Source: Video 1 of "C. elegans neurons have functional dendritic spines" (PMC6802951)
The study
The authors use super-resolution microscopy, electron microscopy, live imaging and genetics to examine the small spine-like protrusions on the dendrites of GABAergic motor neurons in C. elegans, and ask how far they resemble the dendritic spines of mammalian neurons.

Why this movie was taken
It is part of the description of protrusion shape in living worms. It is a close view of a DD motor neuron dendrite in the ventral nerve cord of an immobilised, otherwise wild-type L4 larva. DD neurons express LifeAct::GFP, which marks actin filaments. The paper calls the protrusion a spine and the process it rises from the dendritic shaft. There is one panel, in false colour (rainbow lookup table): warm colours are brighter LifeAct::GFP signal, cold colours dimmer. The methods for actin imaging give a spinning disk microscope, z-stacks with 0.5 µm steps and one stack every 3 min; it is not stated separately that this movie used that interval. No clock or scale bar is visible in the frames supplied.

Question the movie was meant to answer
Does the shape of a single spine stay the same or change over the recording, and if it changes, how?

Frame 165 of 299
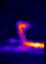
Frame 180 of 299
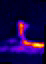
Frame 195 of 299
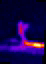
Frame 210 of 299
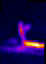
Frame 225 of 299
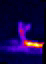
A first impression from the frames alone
Two parallel actin strands in one spine: the neck signal appears to lead toward the side arm, while the bright rod ends beside it. Seen: at 165-195 the rod's lower end is stepped sideways from the thin neck signal, and at 180 the rod fades out just above the neck. At 195 and 270 a fainter strand runs up from the neck along the arm-side flank of the rod. Earlier (1-60) rod and neck look more in line. Inference: the rod and arm may be separate filament bundles with different roots, which would explain why they brighten and dim independently. The rod could be a head-restricted bundle and the neck-to-arm strand a continuous one. The offset is only about one or two native pixels.

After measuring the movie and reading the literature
Two actin strands in a spine, probably unresolved
In one worm dendritic spine that grows a side branch, the bright upper actin rod sits slightly to one side of the thin neck below it, but the shift is about one camera pixel or less and looks more like a bent, Y-shaped spine blurred by the microscope than two separate actin strands.

The claim is that a branching spine holds two actin strands: one from the neck into the new arm, and a brighter rod that stops beside it. The decisive tests, single z-planes, super-resolution and bleaching, cannot be run here. What can be tested does not support two roots in this one spine.

The movie is a slideshow of 20 images; the cited frames are nine of them. A thin straight process, the shaft, is 2.13 native pixels wide after blur, so strands one pixel apart can only be inferred.

Seen: the neck lies to the arm side of the rod. Relative to the rod axis, the shift exceeds 0.3 pixel in 6 of 9 cited images, peaks at 1.3 in image 12 and is near zero in image 20. It begins before the cited frames. The rod fades above the neck from the first image, more steeply than later.

A simulated single bent spine with an arm reproduces these shifts: 18 of 18 sharper bends give 0.84-1.41 pixels, and gentler ones 0.4-0.5. A simulated two-strand spine gives only 0.3. The shift therefore does not reveal two strands.

Against this reading, 5 of 9 cited images need a second component in at least one lower row, versus 1 of 11 before (p=0.05). Only 2 of 9 need it in both rows; two-strand simulations do so 12 of 12 times and bent Y simulations 2-7 of 12. Image 19 (frame 270) is wider than any simulated Y and is the best case for the claim. Yet its arm is dim while the flank is bright. In the next image the arm is clearest and the rod runs straight into the neck. Across 20 images the neck does not brighten with the arm (rho -0.10). Whole-image fits favour two strands in 6 of 9 cited images, but also in an image before the arm appears, so they cannot decide.

In Video 2, one other branched spine shows no consistent shift of neck toward the arm: 2 of 17 images.

The source paper reports the branch and prints every image in Fig 1J; Figs 2 and 3 show branched spines by EM without traced filaments. Mammalian tomography finds a branched mesh with little sign of parallel fibres, while STED work describes loose longitudinal plus branched filaments in necks. Left as new is only an unproven two-root idea. A bent Y at the resolution limit is my reading (about 80%, inferred); why the spine bends is untested.

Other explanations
1. Two bundles with different roots, neck strand feeding the arm (about 0.08). FOR: 2 of 9 cited images (tp12, tp19) fit two components in both rows; at tp19 the rod component falls 107-69-25 over rows 16-18 while the flank rises 49-65-76; delta BIC 5.5 for two strands at tp19. Strands closer than those simulated were not tested. AGAINST: 7 of 9 do not meet the two-row test. At tp19 the arm is dim (18.9) while the flank is near its brightest (65.1). Neck does not covary with arm (rho -0.10; differences 0.01, n=20), but the trace is noisy. Flank follows shaft in level (rho 0.57, p=0.009) but not in differences (0.27, n.s.). In whole-image fits two strands win in 6 of 9 cited images by delta BIC above 0 (tp13, 15, 16, 18, 19, 20), which counts for this rival; but they also win at tp4, before the arm (33.5), and at tp20 and tp18 with flank amplitude 0 at row 15.5, so the win is not a sign of a flank strand.
2. Motion in the z-stack, deconvolution or alignment (about 0.07, mainly tp19). FOR: both processing steps were used; borders tilt between images, tp19 opposite to tp10-14; neck base at tp19 is at column 12.0 versus 11.2-11.7 in the other late images. AGAINST: border tilt at tp10-14 is opposite to the step.
3. Rod and neck at different depths in projection (about 0.05). Plausible, untestable here.

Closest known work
Nearest: PMC6802951 (source, opened): same spine and same branch. Left as new: only the sub-pixel rod/neck offset and the two-root idea, neither established.
PMC5107894 (passages opened): STED in mammalian spine necks; describes loosely aligned longitudinal plus branched filaments in the neck, branched network in the head. Same: head and neck actin differ. Differs: no separate bundle per branch.
PMC9617608 (passages opened): EM tomography, mouse; uniform branched mesh, little evidence for unbranched parallel fibres.
PMC2771285 (passages opened): heterogeneous actin motion within one spine.
PMC13590087 (passages opened): fascin foci in heads, rarely necks.
PMC5435805 (passages opened): review.
PMC3656002 (listing only): protrusions from spine heads.

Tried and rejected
Luma-only decoding was dropped: the LUT is flat in luma at mid intensity. The two-component test is weak: a simulated straight rod with no arm passes it in at least one row 7 of 12 times and in both rows 1 of 12. The simulated noise may exceed the real noise, since real early images pass only 1 of 11, so the simulated false-positive rate may be too high. Whole-image Y versus two-strand fits recovered simulated truth 6 of 6 times, but favour two strands at tp4 before the arm, so model error dominates in real data. Correlations are uncorrected for many pairs and n is 20. Rod against arm is rho -0.79 (differences -0.55, p=0.014): opposed brightness, which does not show separate roots and in level is confounded by time and possible bleaching.

